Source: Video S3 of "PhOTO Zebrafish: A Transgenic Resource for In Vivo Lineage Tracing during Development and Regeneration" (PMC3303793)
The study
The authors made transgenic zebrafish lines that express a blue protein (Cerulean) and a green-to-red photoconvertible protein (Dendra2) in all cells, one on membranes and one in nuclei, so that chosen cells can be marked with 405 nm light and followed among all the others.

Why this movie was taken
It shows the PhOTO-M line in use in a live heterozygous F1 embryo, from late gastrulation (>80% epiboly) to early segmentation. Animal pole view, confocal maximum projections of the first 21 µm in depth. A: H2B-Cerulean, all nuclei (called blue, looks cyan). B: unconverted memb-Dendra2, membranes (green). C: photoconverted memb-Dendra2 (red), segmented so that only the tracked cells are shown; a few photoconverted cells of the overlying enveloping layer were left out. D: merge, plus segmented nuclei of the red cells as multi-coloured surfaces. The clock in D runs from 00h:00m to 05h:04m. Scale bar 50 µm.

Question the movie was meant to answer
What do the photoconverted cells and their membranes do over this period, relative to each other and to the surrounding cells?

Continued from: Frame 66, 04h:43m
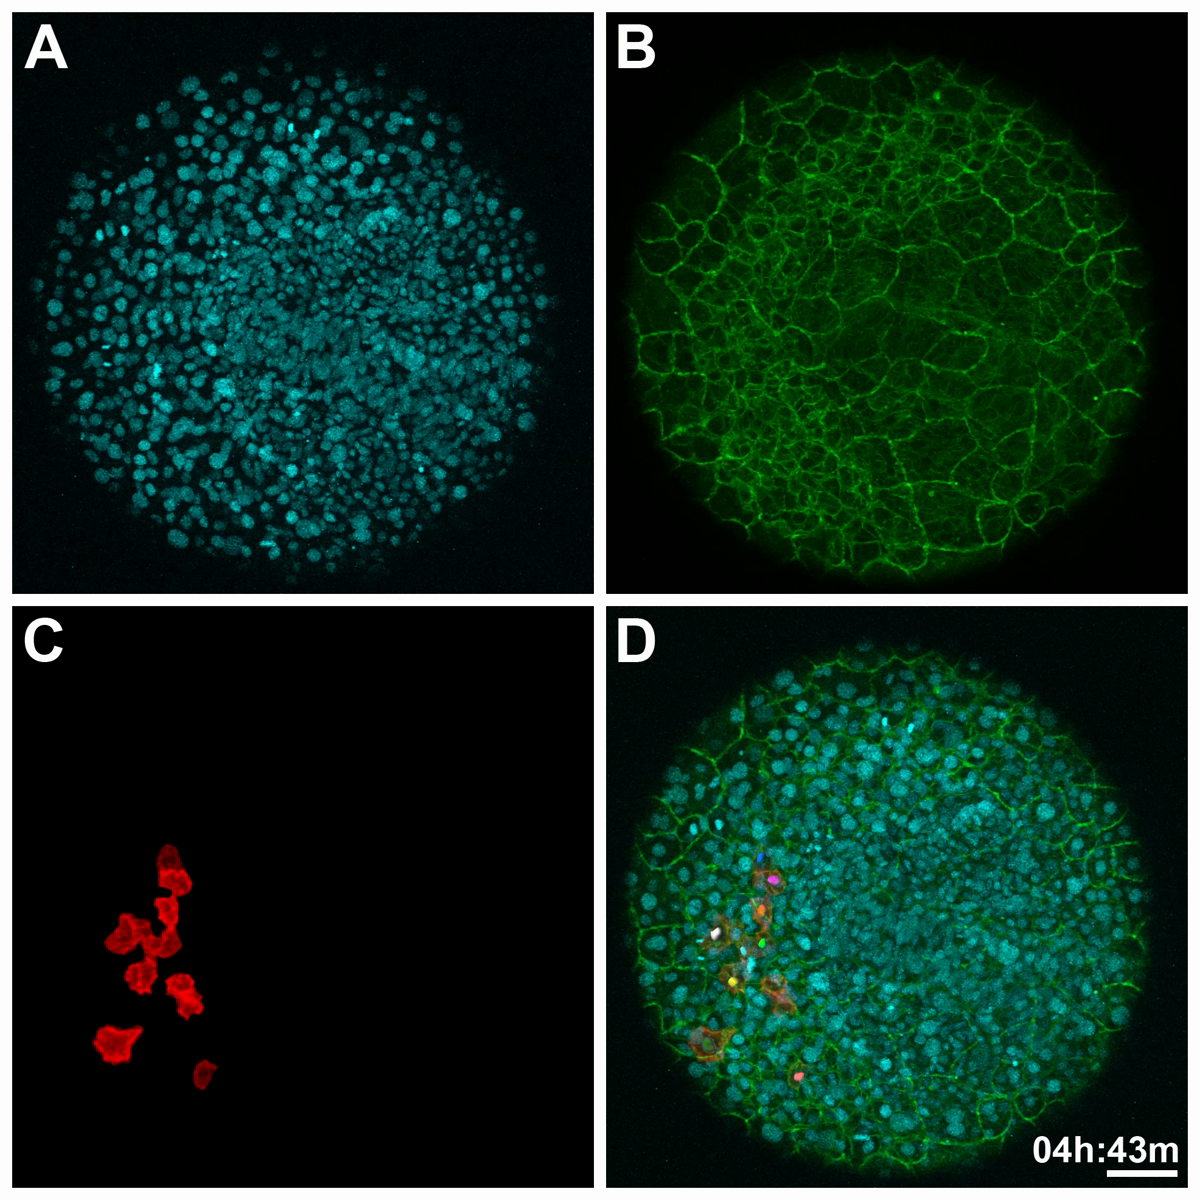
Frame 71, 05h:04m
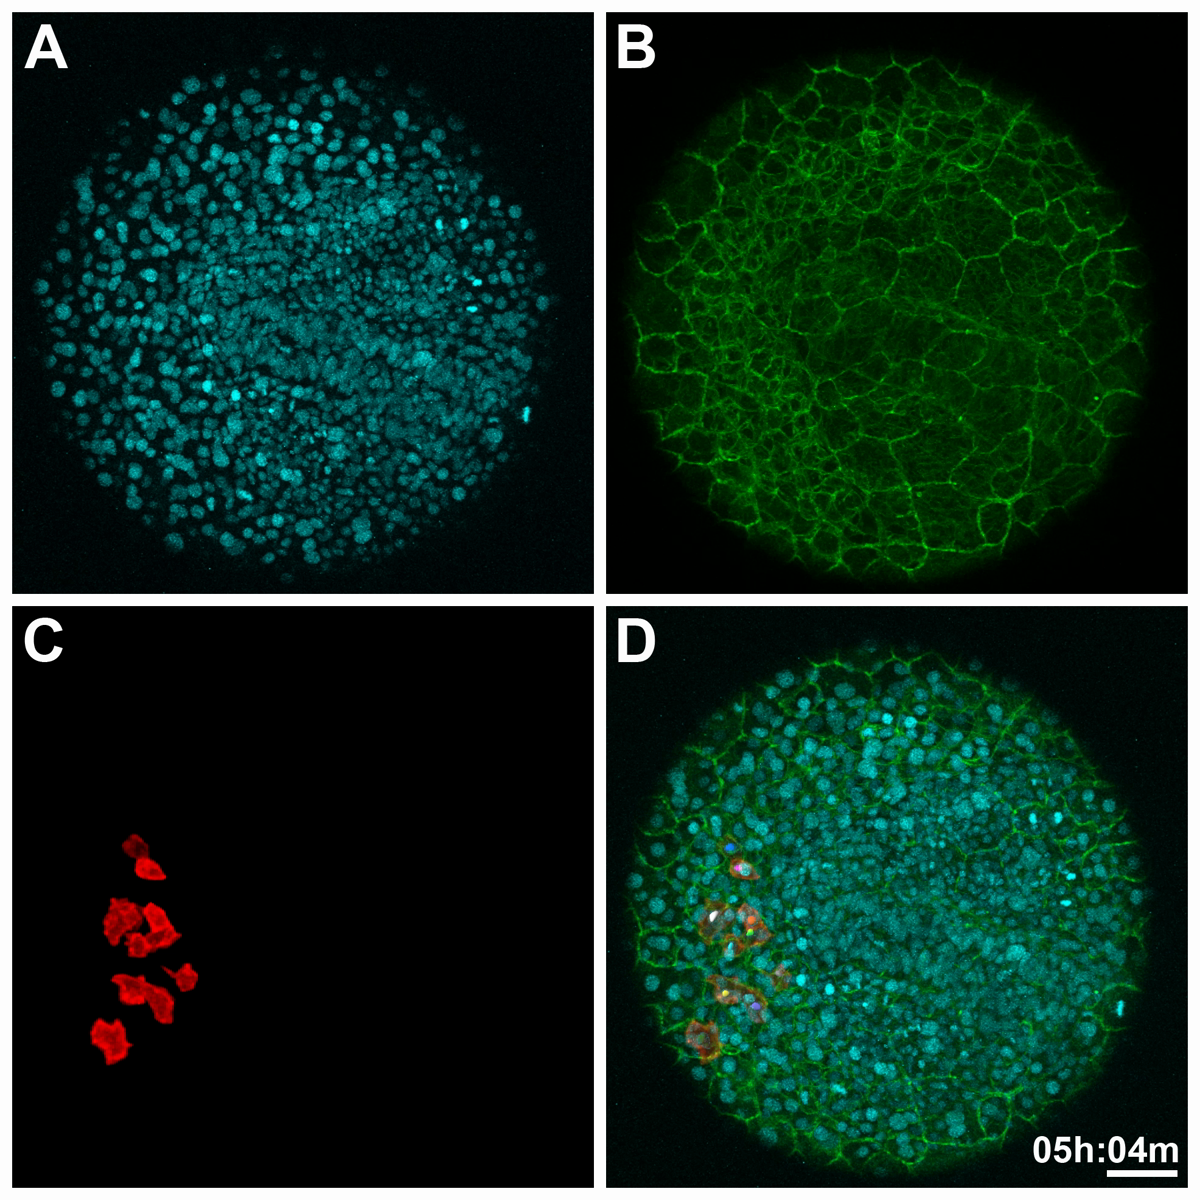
The tracked deep cells keep swapping partners, and the fastest movers have changed. The bright–dim pair at the end farthest from the lone cell has broken from the central chain, moving roughly 25 µm forward in 21 min. Meanwhile, the lone cell has nearly stopped (about 5 µm) and lost its tapering tail, consistent with rear retraction after crawling. The rear pair has split: one cell appears to have joined a neighbour ahead, while the other extends a thin process of 10–14 µm, either a protrusion, a drawn-out contact, or a membrane tether like those that join some sister cells in other work (PMC3102083). The central cells have gathered around a small gap, probably filled by unlabelled cells.

The dim cell that left first is no longer visible; it probably sank below the imaged depth or was lost in segmentation, as nothing shows it dying.

Bright chromatin plates suggest untracked divisions, now also opposite the tracked cells. Companion bright-field images show the brain rudiment with paired bulges, probably optic vesicles, and all the tracked cells lie outside its outline, strung around its front. Over five hours, a compact patch has become small groups in the ectoderm rimming the brain, still moving forward while exchanging neighbours.

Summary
The animal cap combines an enveloping epithelium with deep cells beneath it that form the embryo proper. From 00h:00m, crowded deep cells advanced toward the sparse side. Enveloping-layer borders drifted by only about 6 µm where they could be followed, so the deep cells slid beneath an almost stationary cover. The converted memb-Dendra2 patch travelled about 185 µm in five hours, averaging 0.6 µm/min, with a lull between about 00h:43m and 01h:27m. It started about 80 µm behind the crowd's edge, closed to about 40 µm by 02h:32m, then kept pace.

Up to 01h:05m the tracked cells stayed in contact, later showing flatter, polygonal outlines. They loosened by 01h:49m, and one had left by 02h:10m. As the front sharpened into a crescent, the group stretched along it, pulled into lobes at 03h:16m and broke up from 03h:37m, reaching about 170 µm by 03h:59m. Thereafter cells moved at unequal rates, losing and remaking contacts. By 05h:04m they formed several small groups. Tracked nuclei rose from eight at 01h:05m to eleven at 03h:59m, consistent with divisions, but no tracked division was caught.

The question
The photoconverted neighbours first travel as one patch with the surrounding cells (00h:00m to 01h:05m), gain on the front (to 02h:32m), then exchange neighbours and disperse along it while still advancing. Their membranes change from short shared edges to broader, angular outlines, some with pointed corners, and one cell bears a thin process at 05h:04m.

The movie answers this partly. Group movement, stretching and separation are clear. Intercalation by unlabelled cells is inferred from the gaps. The extra nuclei may be daughters or cells newly resolved, one cell disappeared, and final fate is unresolved, because the view is a shallow projection, sampled every 22 min, of segmented cells without fate markers.

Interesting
Companion bright-field images of the same embryo show the tracked cells just ahead of the forming brain, and outside its outline at 05h:04m. They are probably not neural plate cells. In other work, a band of preplacodal ectoderm surrounds the anterior neural plate (PMC2944784), and olfactory and lens precursors lie there at 12 h after fertilisation (PMC5749950). The position is sure, the fate (placode or epidermis) a guess. Staining for p63, dlx3b or six1 after tracking would test it.

Fine deep-cell outlines form a crescent that moves with the front, while outlines behind it fade (02h:32m to 05h:04m). The crescent matches the ectoderm outside the brain's grooves; inside them cells probably lie deeper or are too densely packed to resolve. The crescent is sure, its cause uncertain because imaging is shallow. Deeper stacks with cross-sections would decide.

The group spreads across the body axis, around the brain's front, instead of converging on the midline. The pushing brain could spread them passively, or they could crawl. Faint parallel membrane streaks inside the plate at 05h:04m hint at aligned cells there, but nuclei across the plate show no clear overall alignment. Laser cuts, and the same tracking in vangl2 mutants where convergence is impaired, would test which tissue drives the spreading.

